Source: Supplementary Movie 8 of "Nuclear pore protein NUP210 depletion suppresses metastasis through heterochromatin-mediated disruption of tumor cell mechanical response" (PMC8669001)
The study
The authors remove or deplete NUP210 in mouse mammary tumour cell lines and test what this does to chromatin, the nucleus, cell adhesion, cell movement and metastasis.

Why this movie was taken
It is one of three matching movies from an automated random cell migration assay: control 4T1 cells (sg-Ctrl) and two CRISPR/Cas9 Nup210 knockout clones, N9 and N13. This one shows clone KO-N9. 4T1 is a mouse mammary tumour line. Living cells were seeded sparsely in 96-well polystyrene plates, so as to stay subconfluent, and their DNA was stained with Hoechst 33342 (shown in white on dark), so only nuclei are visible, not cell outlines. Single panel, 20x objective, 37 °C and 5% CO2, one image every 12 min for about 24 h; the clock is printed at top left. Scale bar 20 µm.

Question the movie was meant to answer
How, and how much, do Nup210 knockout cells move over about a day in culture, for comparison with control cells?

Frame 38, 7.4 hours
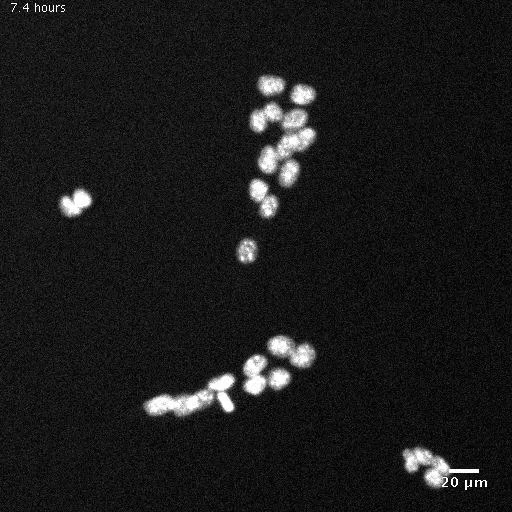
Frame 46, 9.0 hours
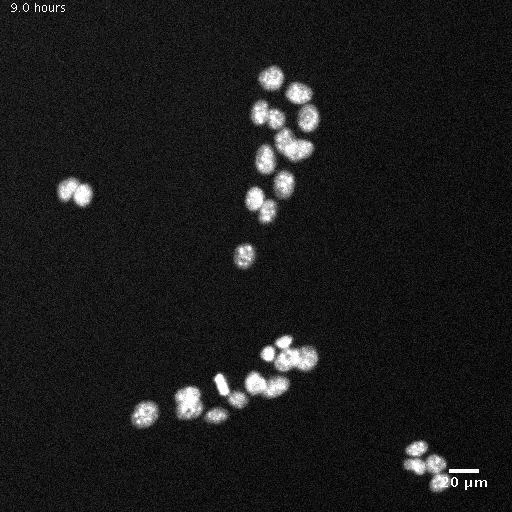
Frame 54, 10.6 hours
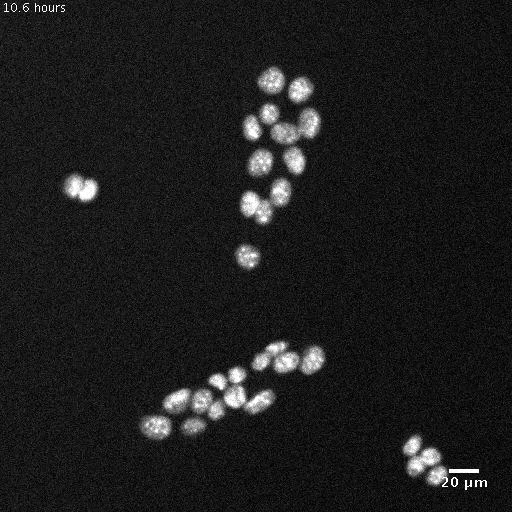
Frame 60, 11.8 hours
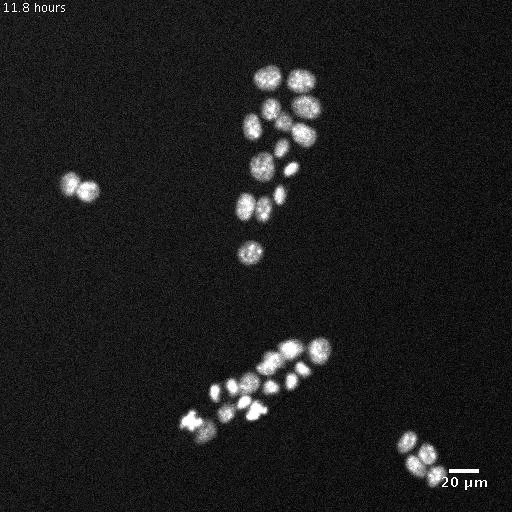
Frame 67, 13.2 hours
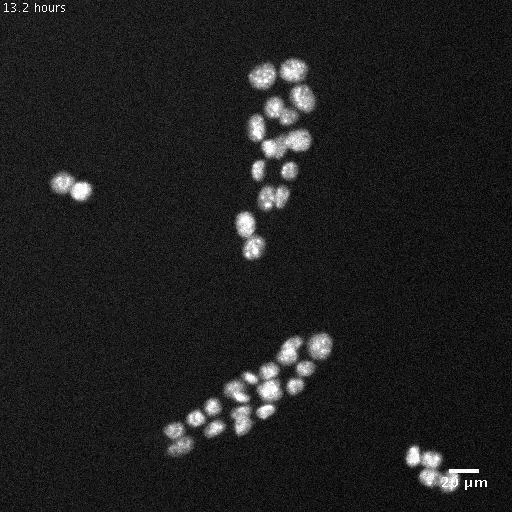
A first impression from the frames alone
End cells slip inward by about 10-30 µm as they enter mitosis. Repeated cases are seen: about 30 µm at 7.0-7.4 h, 16 µm at 11.6-11.8 h, 22 µm at 15.8-16.2 h, 20 µm at 22.6-23.0 h, and smaller shifts in the chain at 18.4, 21.4 and 24.0 h. The fast phase coincides with chromatin condensation. Mitotic cells are known to reduce substrate adhesion, so a retained junction or tether under tension could reel a rounding cell in. That would make mitosis a readout of stored tension and a brake on dispersal. One outer-edge cell dividing at 8.2-8.4 h kept its place, so the effect is not universal. The nucleus recentring inside a rounding, previously elongated cell could explain the smaller shifts.

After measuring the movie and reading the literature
Dividing edge cells often jump toward their group
In three movies of breast cancer cells, 12 of the 17 tip-cell divisions followed showed the nucleus jumping more than 10 µm back toward its group within 24 minutes, which non-dividing tip cells did far less often, and it happened in control cells too.

In small 4T1 groups on plastic, cells at the tips have neighbours on one side only. The first reader saw several of their nuclei jump inward on entering mitosis. They do: in this KO-N9 movie 5 of 7 end-cell mitoses move more than 10 µm toward the group within 24 min (17-27 µm in the four large cases), against 0 of 14 other mitoses. Across three movies it is 12 of 17 end and 1 of 24 other mitoses.

The comparison with non-dividing end cells needs care. My automatic tracker gave a tiny interphase rate, but when tested it recovered only 6 of 12 known jumps, so that null is too optimistic. A tracker-free test, whether the old spot is empty 24 min later, catches 12 of 12 known jumps. It finds 9 of 861 interphase windows vacated in KO-N9, 63 of 611 in the control and 30 of 794 in KO-N13, in any direction. Mitosis still stands out, but inward slips without mitosis are real: one uncondensed cell jumps about 13 µm at frames 31-32, and the right end collapses inward at frames 85-88. The 11.6 h cell also moved inward before it condensed. In the four large cases neighbours moved only 1-5 µm.

This is not a knockout trait. The control shows 6 of 7, including a well-separated cell that moves 42 µm. KO-N13 shows 1 of 3, too few to judge. With one field per line, no genotype comparison is justified.

The simplest account is mitotic rounding with an uneven hold: the outer part lets go and the body rounds up on the neighbour side. Published force measurements report weaker matrix and stronger cell-cell adhesion in mitosis. The paper's own Fig. 6c shows knockout cells so small that recentring of a nucleus would hardly give 17-27 µm, though on other substrates. For the larger control cells recentring remains open. Movement of the cell body, a retained junction, stored tension and a brake on dispersal are all untested, because only DNA is visible.

The source paper pools tracks into speed (Fig. 7f) and follows nuclear area through mitosis (Fig. 4n), and no passage found reports this motion; supplement pages were searched only by keyword. The nearest opened paper supplies the adhesion switch; what is left as new is the directed jump at group ends. Limits: 41 hand-placed mitoses, not every mitosis, a cut-off chosen after seeing the data, and three fields.

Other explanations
1. Nucleus recentring in a cell whose footprint stays put (about 40% likely to contribute; could suffice for 5-15 µm shifts and for large control cells). Against: knockout jumps exceed the typical cell width in Fig. 6c, measured on other substrates. Cannot be excluded.
2. Active pull by neighbours through a tense junction (about 25% as main force). For: direction and size. Against: neighbours barely move outward in return; the cell's own cortex could do the same. Untested.
3. General edge slipping or group contraction, only coinciding with mitosis (about 10%). For: non-mitotic inward moves at frames 31-32 and 85-88; vacated interphase spots 63 of 611 windows in the control; W7's neighbours moved 7.8 µm; outward moves >10 µm also occur in the control (14 of 799) and KO-N13 (12 of 1087). Against: 5 of 7 versus 9 of 861 in KO-N9, and small neighbour motion.
4. Selection (about 10% to inflate sizes): mitoses were listed and placed by hand, some control ones noticed through their jump, not all mitoses counted, one field per line. p = 1.8e-5 (KO-N9) and 1.6e-7 (control) for edge mitoses against the tracked null treat windows as independent and rest on a tracker blind to many jumps; I do not rely on them.
5. Identity swap: possible at 7 h, not for the well-separated control W1.
6. NUP210-specific defect (under 5%).

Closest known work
Nearest opened: PMC10104879 (passages). Single-cell force spectroscopy; mitotic cells weaken matrix adhesion and strengthen adhesion to adjacent cells. Same: the adhesion switch that would favour rounding toward neighbours. Differs: forces, not edge-cell displacement, in the passages read. What is left as new is only the directed, position-dependent jump of mitotic nuclei at group ends.
PMC7614879 (passages opened): oncogenic Ras raises cell displacement around mitosis and severs retraction fibres in MCF10A. Differs: not directed relative to neighbours; displacement removed from the main shape measure.
PMC4910015 (abstract opening only): edge retraction in mitotic rounding correlates with spindle axis.
PMC9106588 (abstract opening only): focal adhesion disassembly at mitotic entry.
PMC7423972 (abstract opening only): review of mitotic rounding.
In seven searches no title or abstract opening described directed inward jumps of mitotic edge cells.

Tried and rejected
Rejected: spliced frames; stage drift; knockout specificity. Withdrawn: my earlier wording that non-dividing tip cells almost never jump. The tracked null (1 of 712 KO-N9, about 4 of 287 control, about 2 of 696 KO-N13 >10 µm) failed its own check, recovering 6 of 12 known jumps; the vacated-spot test replaces it, but was not sorted by direction. No-area-filter tracked null: inward >10 µm 4 of 897, 13 of 799, 3 of 1087.
Results against: KO-N9 edge (>=0.5) versus interior mitoses not significant (p=0.18); outer-edge cells C5 (-3.2) and C8 (-1.3) did not move in; control W5 moved -4.2; non-end control W15 moved 11.0; W4 moved 36 µm but had neighbours on both sides (0.07), so it is not counted. Automatic mitosis detection was too insensitive in KO-N9. B2 (8.2 h, reader's exemption), B9, the isolated doublet and the four-cell group were not measured.

